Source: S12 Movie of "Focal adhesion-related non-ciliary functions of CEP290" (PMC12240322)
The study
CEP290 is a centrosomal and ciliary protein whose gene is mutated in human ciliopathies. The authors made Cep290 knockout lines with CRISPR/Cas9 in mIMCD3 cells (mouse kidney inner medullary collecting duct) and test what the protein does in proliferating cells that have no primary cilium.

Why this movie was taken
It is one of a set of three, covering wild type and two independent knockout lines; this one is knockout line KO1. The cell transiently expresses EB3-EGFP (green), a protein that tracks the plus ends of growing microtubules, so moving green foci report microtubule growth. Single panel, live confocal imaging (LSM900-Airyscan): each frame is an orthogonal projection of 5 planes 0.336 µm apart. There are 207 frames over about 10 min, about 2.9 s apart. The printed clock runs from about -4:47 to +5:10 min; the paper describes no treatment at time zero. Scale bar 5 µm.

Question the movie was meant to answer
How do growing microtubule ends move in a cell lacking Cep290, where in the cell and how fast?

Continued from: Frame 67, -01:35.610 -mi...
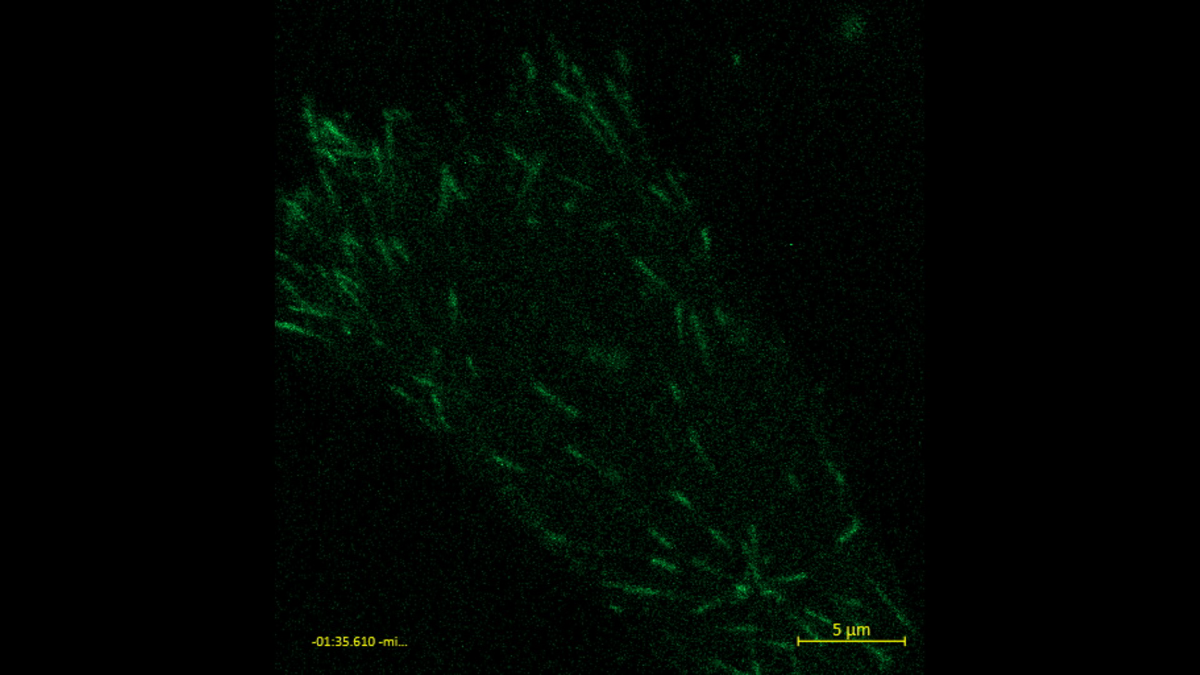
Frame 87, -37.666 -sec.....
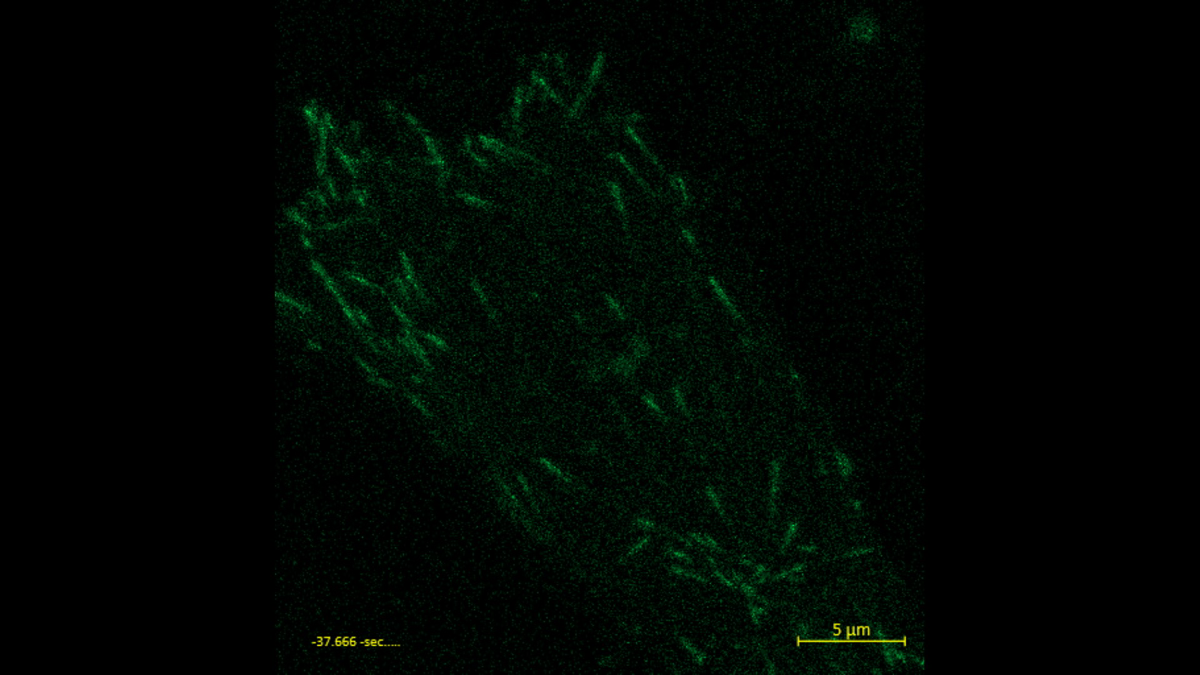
Plus ends at the lateral front turn over in cohorts. The crowd described last time thins within about 20–30 s, so it was transient. Its ends probably stalled at the membrane or switched to shrinkage, both of which remove EB3. Over the last 20 s, new comets arriving along the margin and from mid-cell refill the area. A compound streak nearly 4 µm long suggests that some share a path, probably bundled microtubules.

One mid-cell end supplying this front grows about 4.6 µm in 20 s (0.23 µm/s), then slows to about 0.15 µm/s as its comet becomes compact. Beyond that, neighbours make its identity uncertain.

In the second protrusion, the nearly parallel set gives way to crossing comets, including one slanted against the rest. Local order there is therefore temporary, perhaps because ends deflect at the cortex or pass at different heights.

The centrosome keeps producing spokes, including one toward the narrow end at roughly 0.2 µm/s. Front fluctuations thus probably reflect arrival timing and microtubule lifetimes rather than failing supply.

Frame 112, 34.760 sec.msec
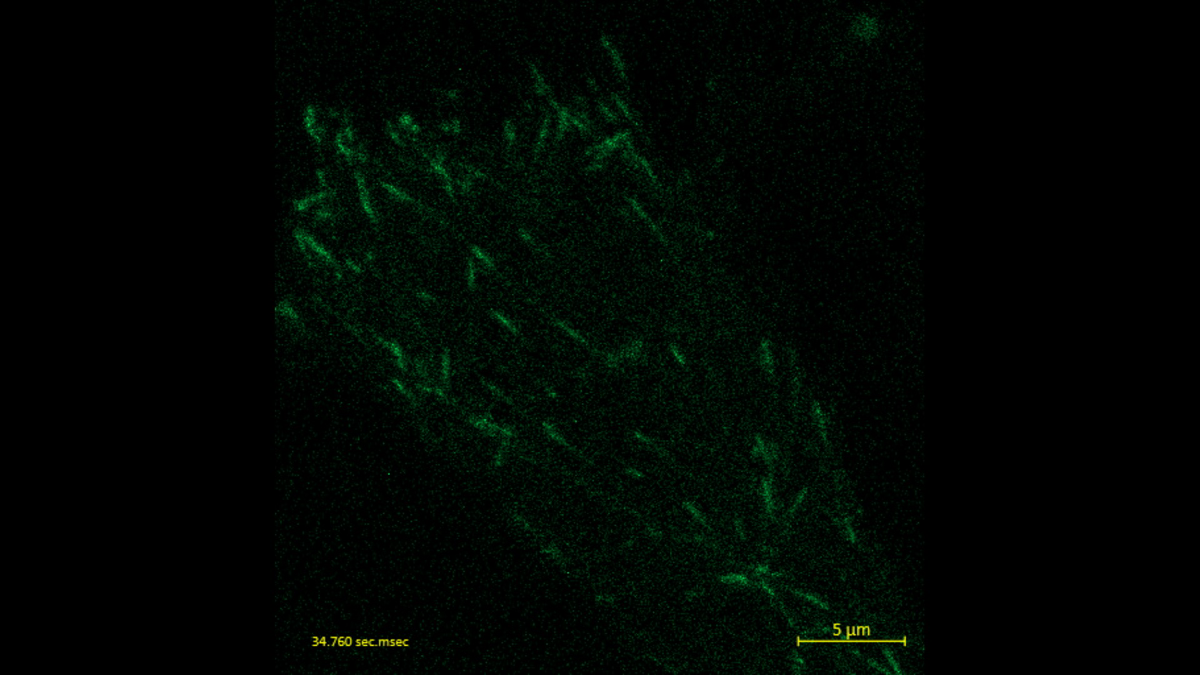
The centrosome now appears to launch microtubules in bursts with a direction. About 15 s before time zero, a tight fan of EB3 comets forms on its side facing mid-cell and the opposite margin. Over the next 25 s, the ends spread several micrometres outward at roughly 0.15 µm/s, leaving fewer spokes behind. Supply continues overall, but its uneven timing could itself create the cohorts seen at the front, modifying my earlier emphasis on arrival and lifetime.

The lateral front is full around time zero, then thins again, while a later group is still along the margin behind it. Two mid-cell ends advance toward the front at about 0.19 µm/s late in the interval.

Two plus ends leave the opposite margin and grow beyond it one behind the other on the same path. The first covers about 6.5 µm in 26 s (0.25 µm/s), then stops and its comet shrinks to a dim spot over the next few seconds, as expected if it has reached a tip. The second stalls partway and dims too. A path that starts at this cell's margin and is used twice suggests a thin extension of this cell rather than a neighbour. Nothing shifts abruptly at time zero, consistent with no treatment there.

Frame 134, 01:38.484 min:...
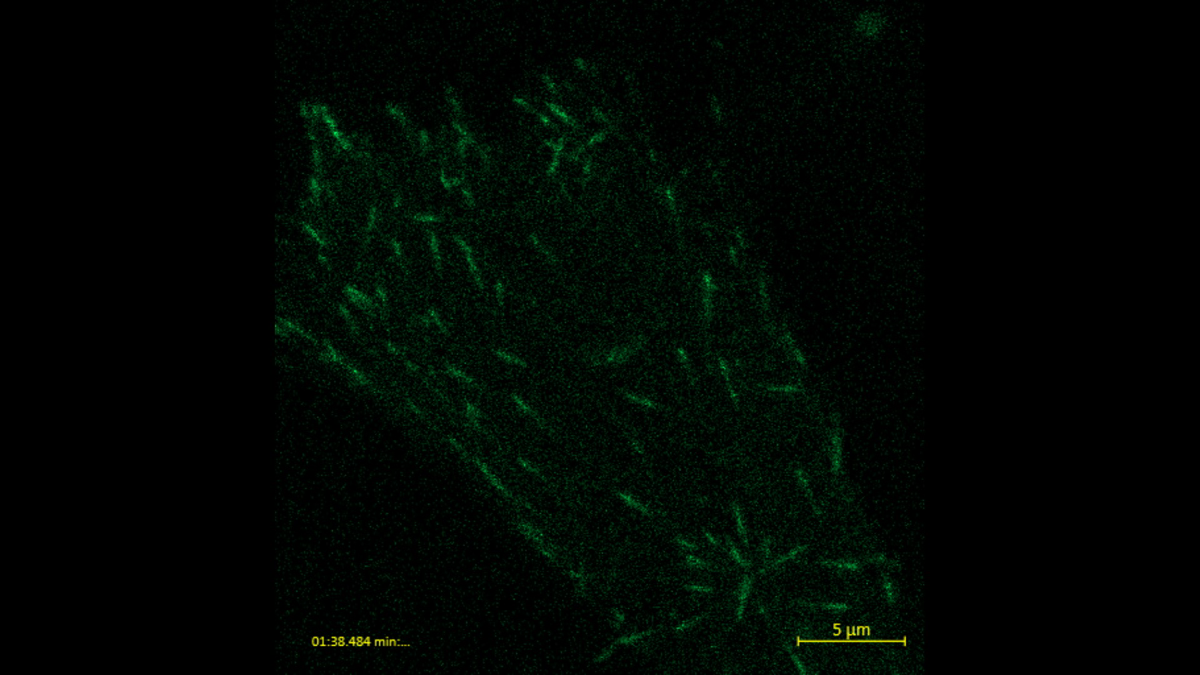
One plus end in the inner front gives a clear view of growth slowing inside the cytoplasm. It starts near the base of the second protrusion and runs crosswise toward the lateral front, covering about 5–6 µm in 40 s. Its rate falls from roughly 0.2 to 0.1 µm/s while its EB3 comet shortens from about 2 to 1 µm, again linking slower tubulin addition to a smaller cap. It appears to be well inside the cell edge, so the membrane is an unlikely cause. Local obstacles or an ageing plus end could explain it.

Mixed polarity also reaches the centrosomal half of the cell. Just aster-side of the static patch, one end crosses the outward array for about 7 µm toward the opposite margin at 0.18 µm/s. Another grows straight back toward the centrosome for about 4.8 µm at 0.14 µm/s.

Along the opposite margin, one end runs forward without a break for about 7.7 µm in 32 s (0.24 µm/s) and passes into the narrow region beyond it. That region is therefore an extension of this cell. In the first protrusion, comets crowd into the corner about 65–90 s after time zero, then thin, another cohort like those at the lateral front.

The centrosome first sends spokes chiefly toward both lateral margins and ends surrounded by them on nearly all sides. Any directional bias is therefore brief.

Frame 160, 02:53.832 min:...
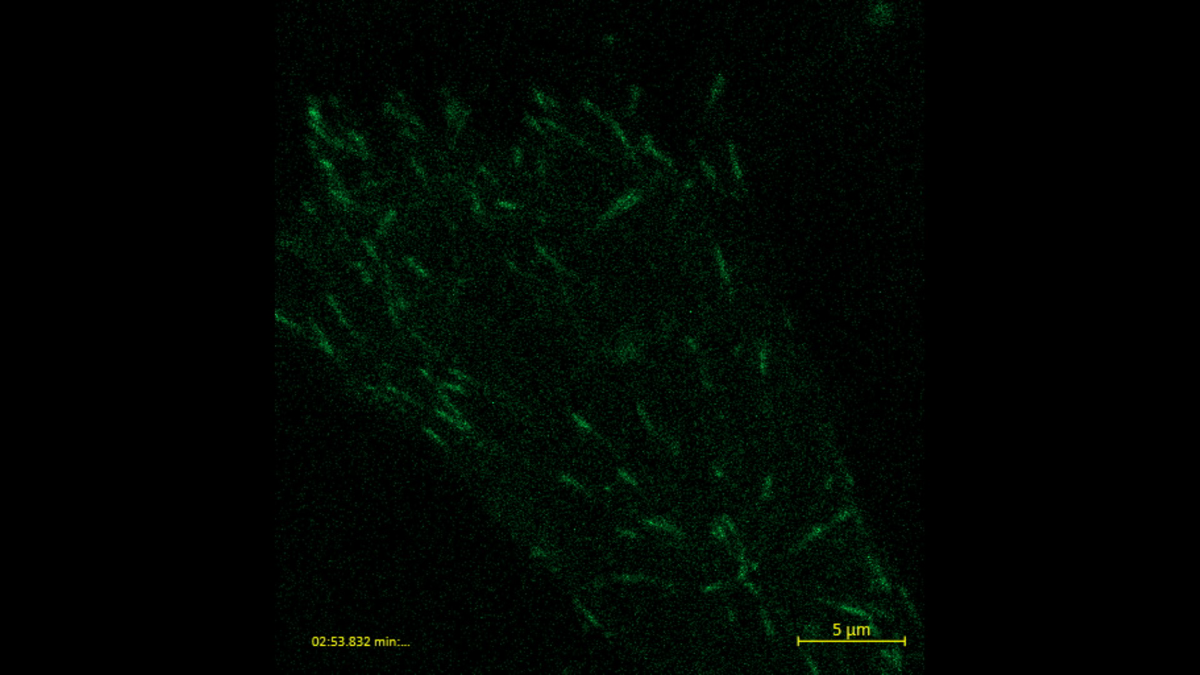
Successive plus ends reuse routes from the centrosome. A spoke toward the opposite margin advances about 2.6 µm in 11.6 s (0.22 µm/s), and streaks reappear on almost the same oblique path about 50 s later and again now. A stable microtubule may guide them, or one microtubule may shrink and regrow.

Along that margin, growth also runs backward. One end follows the edge away from the front toward the narrow end for about 4.2 µm in 29 s (0.14 µm/s), ending as a bright comet, and others take the same course nearby. Ends that met the cortex and turned could do this, as one spoke seemed to early on, but where these began is not seen.

In the inner front, an end that is probably the same throughout grows crosswise from the lateral side toward the second protrusion, opposite to the crosswise end just described. It covers about 7 µm in 38 s, first at roughly 0.25 µm/s and later below 0.2 µm/s, without its comet shortening. Cap length therefore does not always follow speed, unless a second comet overlaps it.

The lateral front fills and thins again, leaving a stretch of margin behind it nearly empty of growing ends. Meanwhile a group gathers at the base of the second protrusion.

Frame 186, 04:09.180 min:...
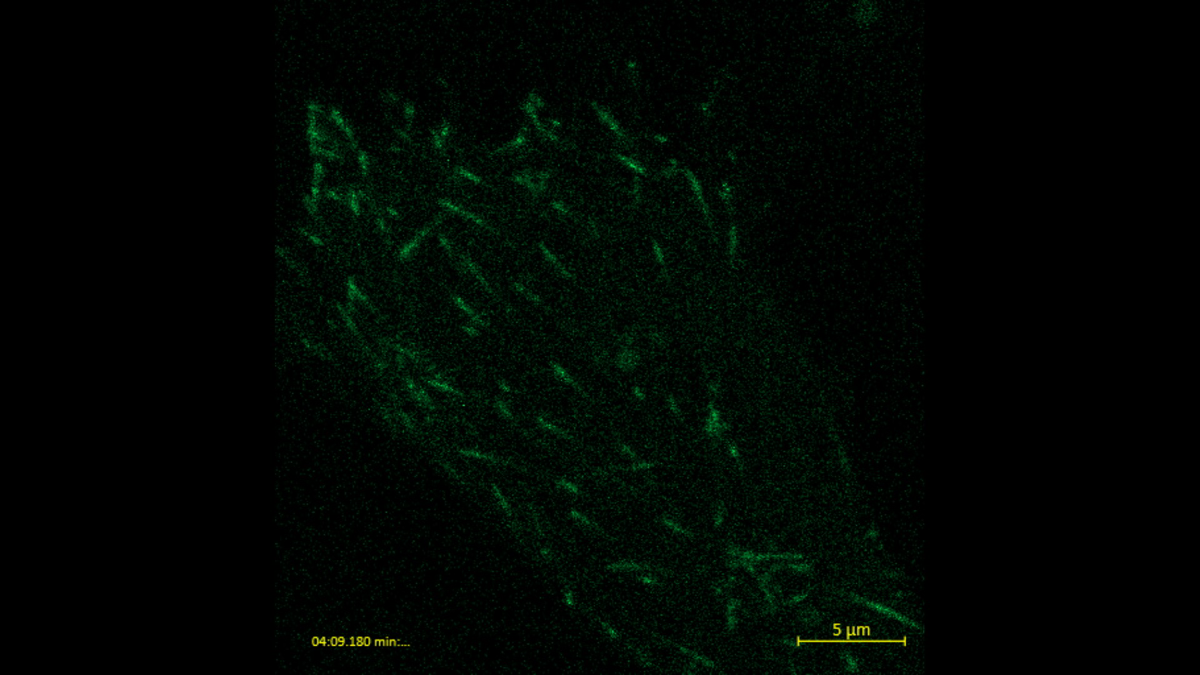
Centrosomal supply now shifts toward mid-cell. A group of plus ends leaves the aster on that side about 3:20-3:30, and by 4:00 the formerly sparse mid-cell and inner front hold a nearly parallel, outward-growing set. The timing allows some of them to have come from the aster, though most ends can't be followed the whole way and one clear one climbs at only about 0.1 µm/s. A front one advances about 3.2 µm in the last 11.6 s (0.27 µm/s), so the fastest growth remains as fast as at the start.

The emptied lateral margin refills with ends in file. Near 3:57 several converge into a bright Y, which disperses within 12 s, as expected for crossing comets. The opposite margin becomes sparse in turn, so supply may alternate between routes.

Two ends cross the inner front in turn and in opposite directions. The first runs about 5 µm toward the second protrusion at 0.19 µm/s. As its comet fades, another runs back toward the lateral front for about 4 µm at 0.23 µm/s. Opposite polarities therefore share this zone. Beside the centrosome, two streaks about 0.5 µm apart now run sideways together. Here, neighbouring or bundled microtubules are likelier than one shrinking and regrowing.

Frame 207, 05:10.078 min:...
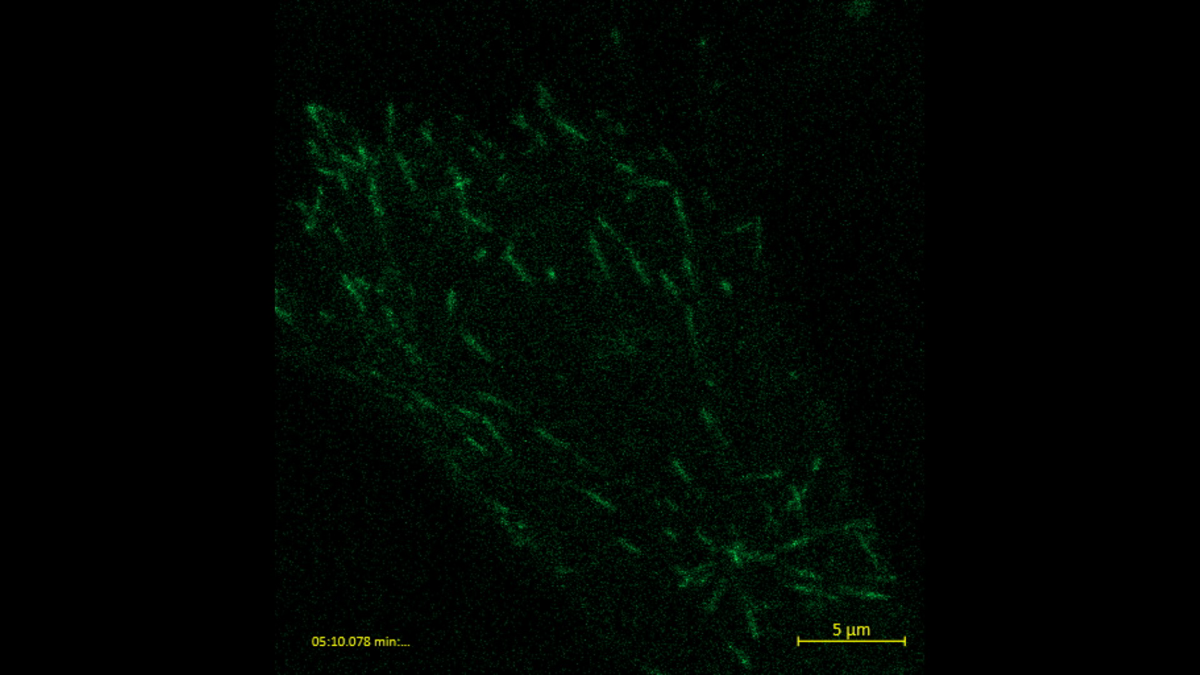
Several microtubules now leave the centrosome along one route and then spread into lanes. Plus ends follow one another from the aster toward the base of the second protrusion, and by about 4:50 four comets advance side by side beyond mid-cell. In the last frame, about four still line one branch roughly 9 µm long, and two or three more lie on a branch diverging from it. One microtubule shrinking and regrowing can't carry several growing plus ends at once, so the shared stretch is probably a bundle or follows older guides that separate further out.

Some ends still oppose this flow. On the aster side of mid-cell, two short ends run crosswise, away from the nearer lateral margin, at about 0.15 µm/s, and later ones grow back past the aster.

The parallel mid-cell set moves on. One end covers about 2.4 µm in 8.7 s (0.27 µm/s) early on, and the area around the static patch is sparse again by about 4:50. The lateral margin also stays filled, so my suggestion that supply alternates between routes was too strict.

The centrosome sends a fan toward the narrow end near 4:50, then finishes ringed by spokes. In this Cep290-null cell, outward growth from an active aster thus persists for ten minutes. The clearest ends grow at 0.2–0.3 µm/s, but they are the faster ones: followed over the whole movie, the typical end moves nearer 0.15 µm/s.

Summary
In this Cep290-null kidney cell, microtubules grow mainly outward from a centrosomal aster near the narrow end, and EB3 marks each plus end while GTP-tubulin is being added. Spokes surround the aster from the first frame (-4:47) to the last (5:10), and the long-axis array points its plus ends toward the broad end. Some ends grow without a visible pause: one covered about 7.6 µm in 29.6 s by -2:13, and another ran along the margin into a narrow extension around 0:40–1:15. Others slow and lose EB3 at an edge (around -3:40 and -3:26) or in mid-cell (by -2:42), probably through pausing or shrinkage, neither of which EB3 shows. A minority grow crosswise or inward: at the inner front from about -4:01, past the centrosome toward the narrow end (-3:00 to -1:38), in mid-cell (about 1:00–1:35) and backward along one margin (1:44–2:13). Supply is uneven. A directed fan spread from the centrosome around time zero, mid-cell refilled by 4:00, and by 5:10 several comets shared a route that split into lanes. Outward growth thus persisted while individual microtubules and local routes changed.

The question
The movie answers this partly. Growth occurs at the aster, through mid-cell, along both lateral margins and in the protrusions, including a narrow one beyond the apparent edge. About 90% of 707 tracked ends grew outward; the few inward ones lay mostly on the centrosomal half of the cell. The hand-followed ends at 0.2–0.3 µm/s (12–18 µm/min) are the fast fraction. Automatic tracking in the projection gives a median near 0.15 µm/s (9 µm/min), with the middle half at 0.12–0.18, and the fast ends make up about the top tenth to fifth. The same tracking of the single wild-type and second-line cells gives medians of about 0.17 and 0.16 µm/s, but the wild-type lead disappears when only longer tracks are kept (0.14 in all three). So an aster and outward growth do not need CEP290, while a small change in speed can be neither shown nor excluded from one projected cell per line, since height is lost and cells differ in shape.

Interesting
1. Several plus ends follow one route from the centrosome and then separate (4:09–5:10). This could mean bundling or guidance by older microtubules or actin. I am fairly confident the route is shared, but not of the mechanism. Imaging EB3 with tubulin and actin labels, then depleting a guide such as MACF1, which steers microtubule growth along actin (PMC3784444), would test it.

2. Centrosomal output seems to come in directional bursts (around time zero; 3:20–4:00). Nucleation or release might fluctuate, and this could feed the cohorts at the front. Confidence is low to moderate, since chance or focus could mimic bursts. Counting departures by angle in faster, deeper volumes and comparing them with random timing would help, alongside a γ-tubulin label.

3. Crosswise and inward ends recur at the inner front, in mid-cell and along one margin. They could be microtubules bent by the cortex, as an early end near the aster seemed to be, or nucleated away from the centrosome, for example at the Golgi, a known second organizing centre in interphase cells (PMC4113106). Mixed direction is certain; its origin is not. Ablating the centrosome, or watching regrowth after nocodazole washout with membrane and Golgi markers, could separate the sources, and many wild-type cells would show whether CEP290 matters.

